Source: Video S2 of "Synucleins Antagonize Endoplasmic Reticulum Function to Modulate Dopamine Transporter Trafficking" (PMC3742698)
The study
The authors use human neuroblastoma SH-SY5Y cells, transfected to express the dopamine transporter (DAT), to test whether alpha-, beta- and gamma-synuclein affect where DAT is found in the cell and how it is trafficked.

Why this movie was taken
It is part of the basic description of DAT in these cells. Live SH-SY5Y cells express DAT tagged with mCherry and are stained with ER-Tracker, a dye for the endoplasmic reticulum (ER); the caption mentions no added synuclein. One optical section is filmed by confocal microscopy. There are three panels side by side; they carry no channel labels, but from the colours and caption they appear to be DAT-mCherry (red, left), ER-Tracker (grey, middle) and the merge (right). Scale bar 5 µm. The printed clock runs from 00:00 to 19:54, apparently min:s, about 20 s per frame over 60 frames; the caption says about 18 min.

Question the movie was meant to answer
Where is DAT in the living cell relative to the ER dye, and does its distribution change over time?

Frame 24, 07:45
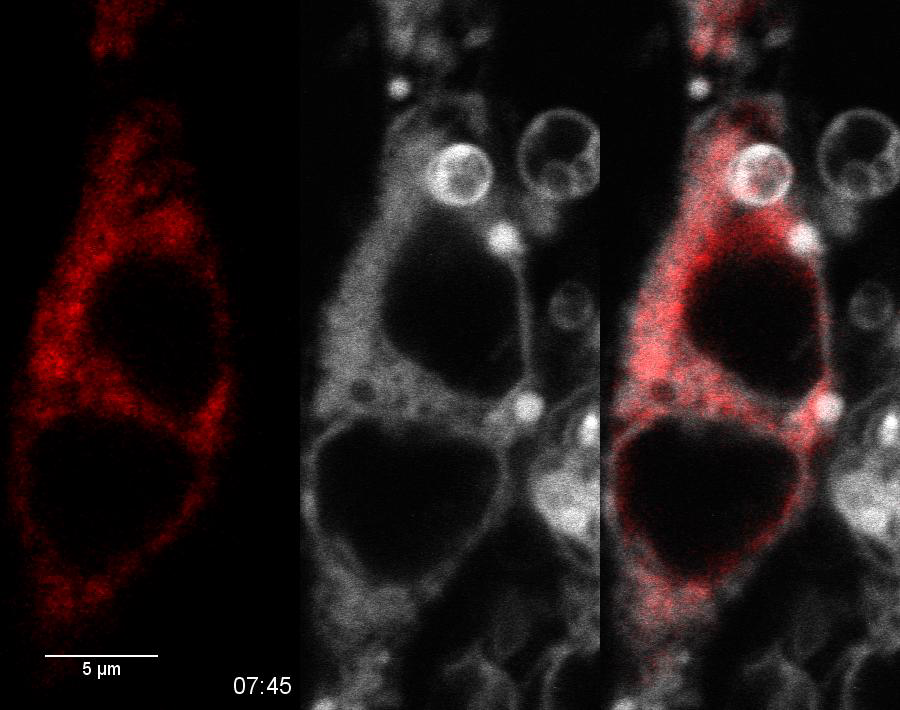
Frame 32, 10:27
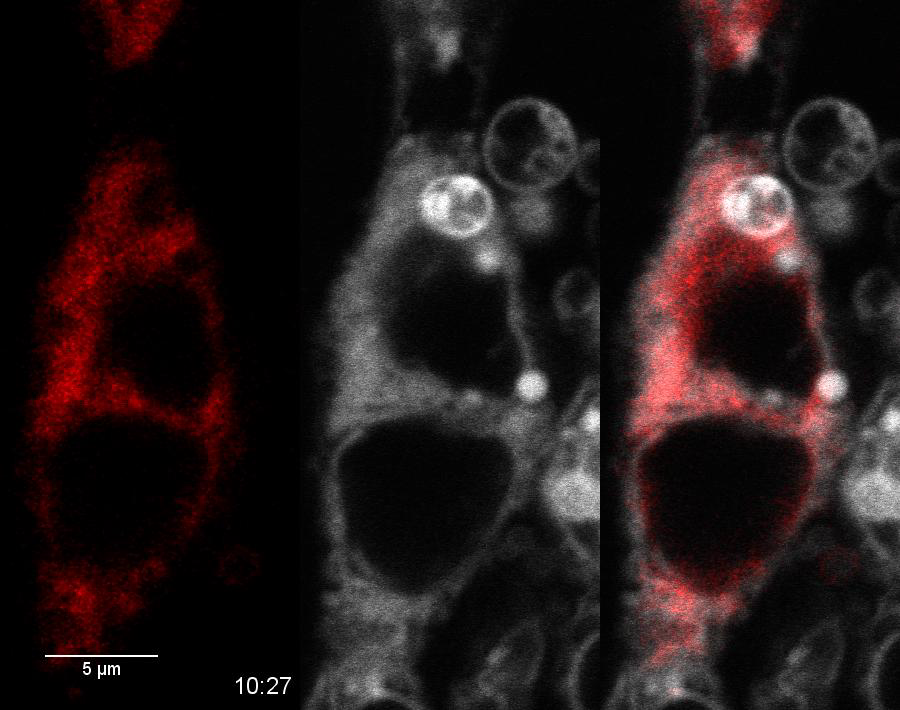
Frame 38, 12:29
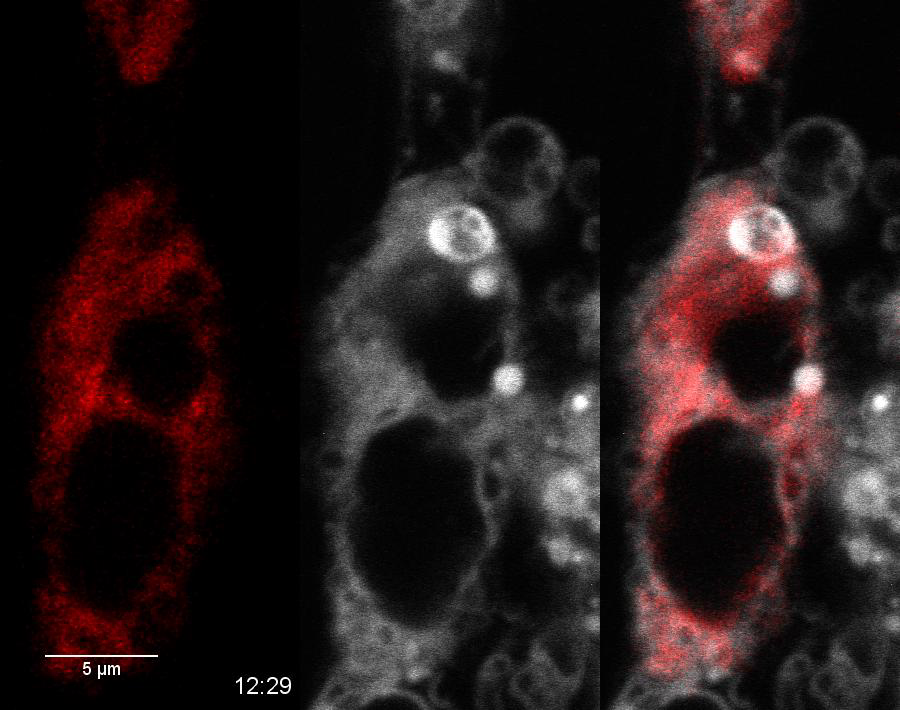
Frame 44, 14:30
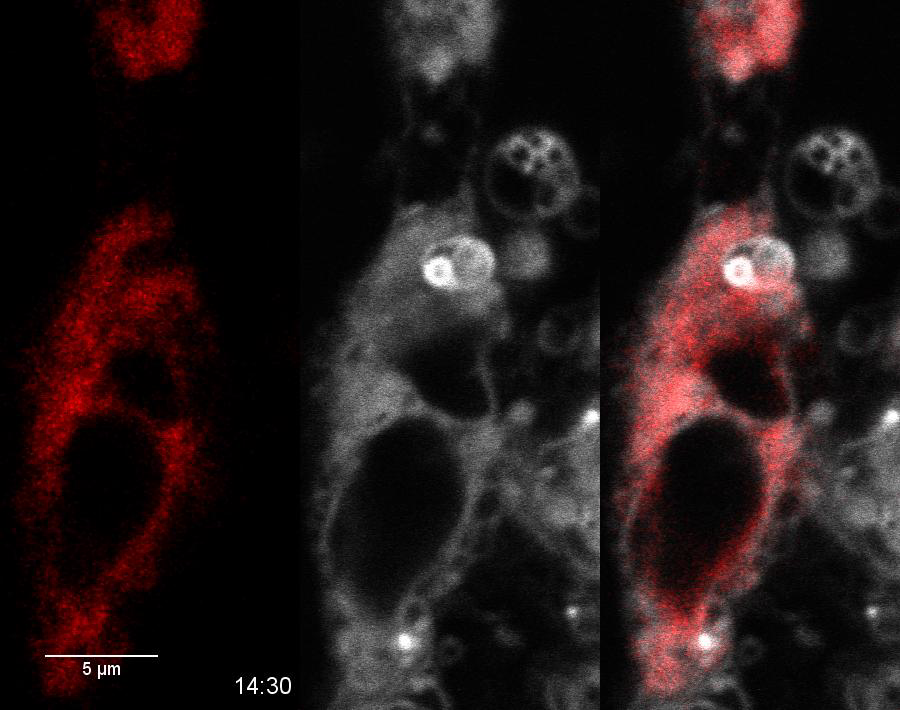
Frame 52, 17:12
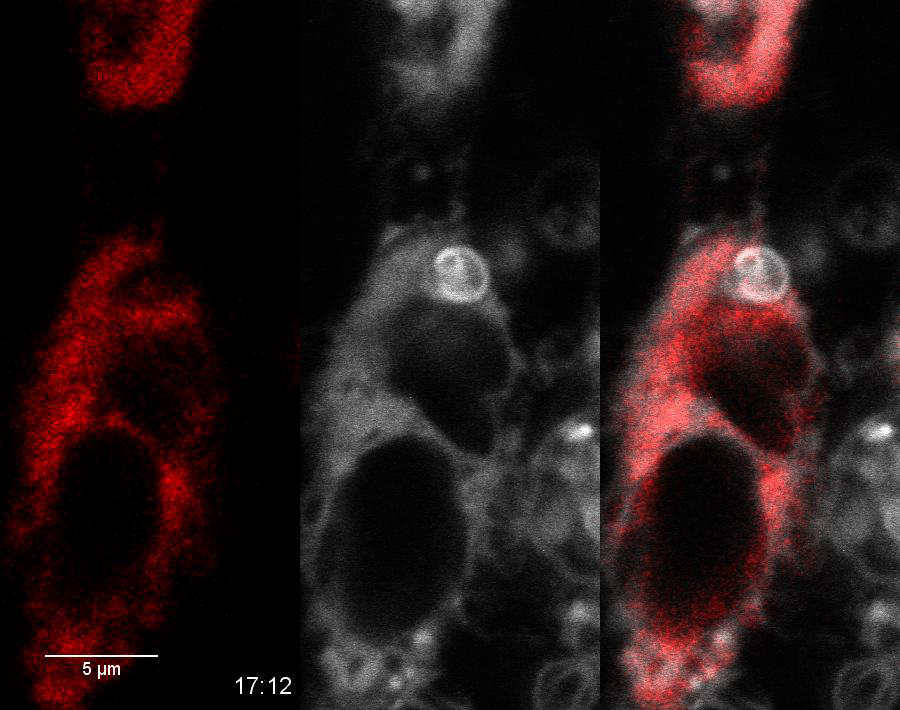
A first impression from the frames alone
The gap looks like a wide, hollow, thin-walled segment whose walls carry faint DAT. Seen: soma and process are continuous at 00:00. From about 07:45 the bulk DAT and ER dye separate, but two roughly parallel thin edges still span the gap, about as far apart as the process is wide. The edges carry dye and, from about 12:29, faint DAT. Small dye puncta sit between them. The gap widens to just over 5 µm at 14:30 and closes to about 3.5 µm by 19:54. Established: a neurite that is simply stretched usually narrows. Inference: this segment may have lost ER and organelles while keeping its membrane tube, or a large clear vacuole may fill it. If the edges are plasma membrane, this is the one place where surface DAT can be seen apart from the ER, so the movie may contain a surface pool hidden elsewhere by crowded cytoplasm. The partial re-closure suggests reversible displacement of ER rather than severing.

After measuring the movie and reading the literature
A neurite base empties but keeps its outline
In one filmed nerve-like cell, the stretch joining cell body and process loses almost all of its ER-dye and transporter signal in the filmed plane, yet two thin side lines, later with a trace of transporter, remain nearly as far apart as before.

This is one neck in one cell. The tests that would settle its structure (z-stack, membrane label, cytosolic marker, bleaching) do not exist for it.

At the start the cell body runs into a process above it. By frames 5-10 the neck already holds dark clear voids, one closed on its outer side by a thin DAT-bearing rim. From about frame 15 the main DAT mass of the soma tip separates from that in the process. The gap reaches 5.9 µm at 14:10, shortens, lengthens to 5.7 µm and ends at 3.6 µm. The final shortening is mostly the soma tip coming back; refilling by ER is not shown.

The first reader's central observation holds. Two thin dye-stained lines join the corners of soma and process across the gap. In frames 35-60 they lie 4.07 ± 0.34 µm apart, against 4.4-5.3 µm at the start, and spacing does not clearly follow gap length. The space between is not clean: because of puncta and strands, mean dye in both edges exceeds the centre in only 5 of 24 frames, though it exceeds the darker part of the centre in 19 of 24.

Faint DAT at the edges appears late: mean 3.0 grey levels, against 1.4-1.7 between and 0.03 or less outside. Both edges exceed the centre in 16 of 24 frames, a count that is partly circular because edges were found from red. Early frames 28-32 show no excess, and the signal is patchy in some late ones. Dyed debris has no red, so this is not dye bleed-through.

My preferred reading is a neck that kept its membrane boundary while ER and most organelles left, probably with enlargement of existing voids (about 55%). The cause is untested, and so is whether the interior is cytosol or a vacuole. Paired retraction fibres or a flattened remnant (about 25%) and ER out of plane (about 15%) remain live.

The surface-DAT idea is weakly supported. The edges have less DAT per dye than the soma; extrapolated round the cell they would hold a few per cent of in-plane DAT, below the paper's biotinylation estimate of about 50%. Clipped background and an unrepresentative neck weaken this comparison. S4 ruffles and filopodia also show weak red, with possible GFP bleed-through.

No hollow neck was seen in the frames viewed of four other movies, and the source passages read do not mention one. DAT at membrane edges is known (PMC6872175); only the emptied neck is left as new, as a single case.

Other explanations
1) Paired retraction fibres, or a collapsed flat remnant, left as the soma withdraws (about 25%). For: the soma tip moves away; edges thin, beaded, broken. Against: width near the original, puncta mostly between the edges (not tracked by identity), DAT-rimmed voids before separation.
2) Focus or z change, with ER-filled cytoplasm above or below the plane (about 15%). For: the upper dark hole shrinks and is covered during the movie; single section. Against: edges remain visible for minutes and the darkest lumen dye is low; 1-2 µm out of plane cannot be excluded.
3) Edges of neighbouring cells or debris (about 3%). Against: they join this cell's corners and carry red; debris does not.
4) Bleed-through or display artefact (about 2%). Against: red is 0 on dyed debris. For: red spreads further into the soma holes than dye, so blur adds to lumen red.

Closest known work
PMC6872175 (opened, passages), nearest: quantum-dot-labelled surface DAT lies at cell edges, filopodia and thin sheets rather than flat regions. Same: DAT at membrane edges. Differs: true surface label, no emptied neurite. Left as new: one neck losing ER while two DAT-bearing edges remain near its original width.
PMC3742698 (source, passages read): same movie; hollow neck not mentioned in them.
PMC5511133 (opened, abstract passages only): DAT accumulates in filopodia; differs in structure.
PMC5532600 (opened, introductory passages): cytoplasmic dilation beside the soma of migrating neurons; there the nucleus moves in, here the soma moves away.
PMC9786993 (search abstract only, not opened): retraction fibres; model for the main rival.
PMC6362286 (search abstract only, not opened): ER retracts from high-order dendrites in atlastin-1 mutants; a genetic state, not a minutes-long gap.

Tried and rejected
Dye bleed-through into red: rejected (debris red 0.00). Neighbour or debris edges: disfavoured by continuity and red signal. Strong thinning by stretch: not supported. DAT enrichment relative to dye: not found; the ratio is lower than in the soma. 'The one place where surface DAT can be seen': not upheld; S4 ruffles and filopodia show red about 11-17 against 5-6 beside them and about 4 background, with GFP bleed-through possible. The a check edge finder lost the right edge before f37 and again at f42; three-frame averaging fixed it from f35, and earlier widths were not used. The f28-32 edge bands in a check are therefore unreliable on the right. The S4 shell measurement included ER and was discarded. The lowest-DAT-row landmark hit the image border and scale-bar region, and the vesicle track was window-limited; neither is used.

